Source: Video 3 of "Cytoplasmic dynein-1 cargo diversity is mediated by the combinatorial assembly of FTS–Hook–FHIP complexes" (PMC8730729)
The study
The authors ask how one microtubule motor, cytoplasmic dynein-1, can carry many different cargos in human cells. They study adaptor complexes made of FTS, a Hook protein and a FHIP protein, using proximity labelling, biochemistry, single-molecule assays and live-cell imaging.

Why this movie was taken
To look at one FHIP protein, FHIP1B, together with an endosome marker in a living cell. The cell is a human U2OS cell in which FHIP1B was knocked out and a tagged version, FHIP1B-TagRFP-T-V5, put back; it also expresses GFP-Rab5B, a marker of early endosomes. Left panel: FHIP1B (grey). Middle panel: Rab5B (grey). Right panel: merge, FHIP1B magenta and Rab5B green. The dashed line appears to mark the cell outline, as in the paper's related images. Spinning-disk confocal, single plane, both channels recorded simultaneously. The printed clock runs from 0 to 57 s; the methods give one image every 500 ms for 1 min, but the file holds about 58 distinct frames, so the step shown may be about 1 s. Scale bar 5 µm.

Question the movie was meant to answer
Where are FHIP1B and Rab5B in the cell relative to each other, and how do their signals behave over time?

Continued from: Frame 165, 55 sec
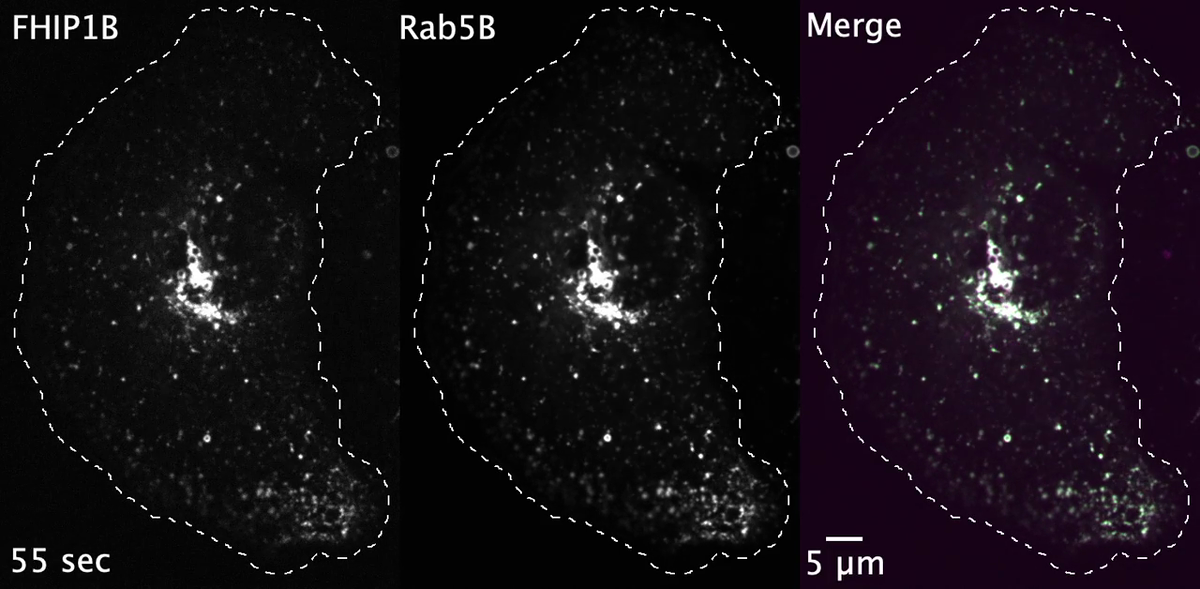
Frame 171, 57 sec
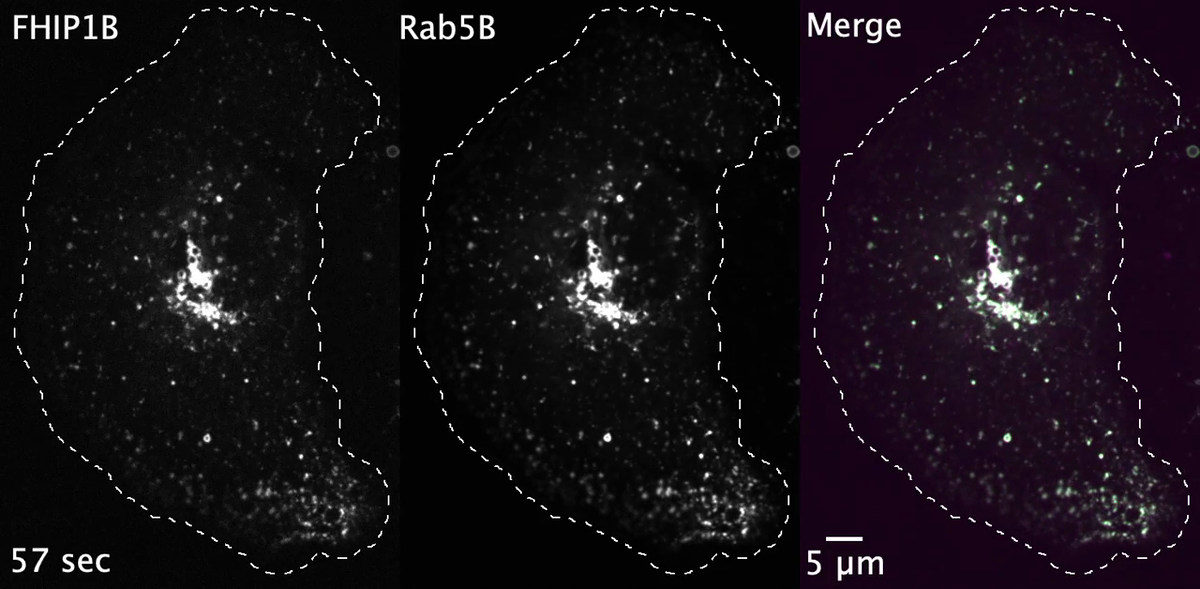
The endosome that made the long inward run has nearly stopped beside the smaller one it met: it drifts no more than about 0.7 µm further toward the cell centre, and the joint body becomes elongated and dims in both channels by 57 s. Parallel dimming fits the carrier leaving the focal plane better than either protein dissociating. The endosome that left its partner at the lobe's edge keeps running inward, nearly another 1 µm, while the partner stays. Below the perinuclear mass, another double-positive endosome shifts about 1 µm outward while a neighbour at similar depth stays put, so opposite moves coexist, though two seconds cannot exclude a random excursion. The column, hollow vesicle and fine streaks over the nucleus persist.

Over the minute, FHIP1B and Rab5B share most resolvable membranes, and FHIP1B stays on endosomes that pause, reverse or run either way. FHIP1B therefore behaves as a persistent resident of early endosomes, consistent with a cargo-side role in linking Hook and its motors to the membrane. The movie does not show those partners, and without an FHIP1B-free comparison it cannot show that FHIP1B drives the movement.

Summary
Early endosomes move along microtubules by dynein, generally inward, and kinesins, generally outward. Dynein needs an adaptor, and FHIP proteins are thought to link the FTS–Hook complex to a membrane. From 0 s, FHIP1B sits with Rab5B on scattered puncta, on the outlines of larger vesicles, in a dense mass beside the nucleus and in a peripheral lobe. Small endosomes alternate between pauses and short moves. One bright endosome near the lobe can be followed for the whole minute: it edges inward by 3 s, steps outward at 9–13 s, turns at about 15 s and runs inward to 22 s, edges outward at 31–34 s, then runs about 3.4 µm inward between 49 and 55 s and slows where it meets a parked endosome. Others run outward (about 4 µm at 4–11 s, below the perinuclear mass) or inward. Two endosomes at the lobe's edge come together, then part from 52 s as one runs inward. Both proteins stay together throughout these moves. The large hollow vesicle and the perinuclear column barely move, and there is no collective inward flow. Direction and speed fit opposing motors, but neither motors nor microtubules are labelled.

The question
FHIP1B and Rab5B occupy largely the same membranes, perinuclear and peripheral, and stay together as endosomes pause, reverse or move. The 0 s frame shows the shared pattern; the stretches at 9–22 s and 47–55 s show shared movement, which supports common carriers better than still overlap does. The movie answers the question clearly for resolvable endosomes, but only partly for the saturated perinuclear mass and faint puncta, which cannot be matched one by one. Some overlap could come from signal leaking between simultaneously recorded channels. Leakage alone is unlikely: FHIP1B fades slowly while Rab5B holds steady, and in the study's Video 1 FHIP1B marks similar puncta and rings in a cell described as expressing only tagged FHIP1B. One cell with reintroduced FHIP1B and added Rab5B cannot show endogenous proportions, or whether FHIP1B causes transport.

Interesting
1. The perinuclear column leans toward FHIP1B at the start, but the lean fades and is nearly gone by 34 s, as FHIP1B dims while Rab5B stays steady. Bleaching probably contributes, yet the fall is steeper there than elsewhere; FHIP1B exchange or focus could add to it. Confidence is low because much of the signal is saturated. Unsaturated ratio imaging with bleaching controls, photobleaching recovery of FHIP1B, and EEA1 and Rab7 markers would test this.

2. One endosome changes direction repeatedly while keeping FHIP1B, and the nearby large hollow vesicle, also carrying FHIP1B, stays put. FHIP1B presence therefore does not set direction or movement by itself. In vitro, HOOK3 can bind both dynein–dynactin and the kinesin KIF1C [PMC11996680], so one adaptor could serve both directions; tethering or drag could hold the large vesicle. Imaging Hook, dynein, KIF1C and microtubules together, then acutely inhibiting each motor, could separate these causes.

3. The peripheral lobe keeps a dense endosome population that reshuffles without visibly draining inward over 57 s, and its total signal is unchanged. It could be an uptake site or a place where outward transport or anchoring retains endosomes. The cluster's persistence is clear, its cause uncertain. Pulse-labelled transferrin and photoactivated endosomes would measure entry and exit, with and without FHIP1B.

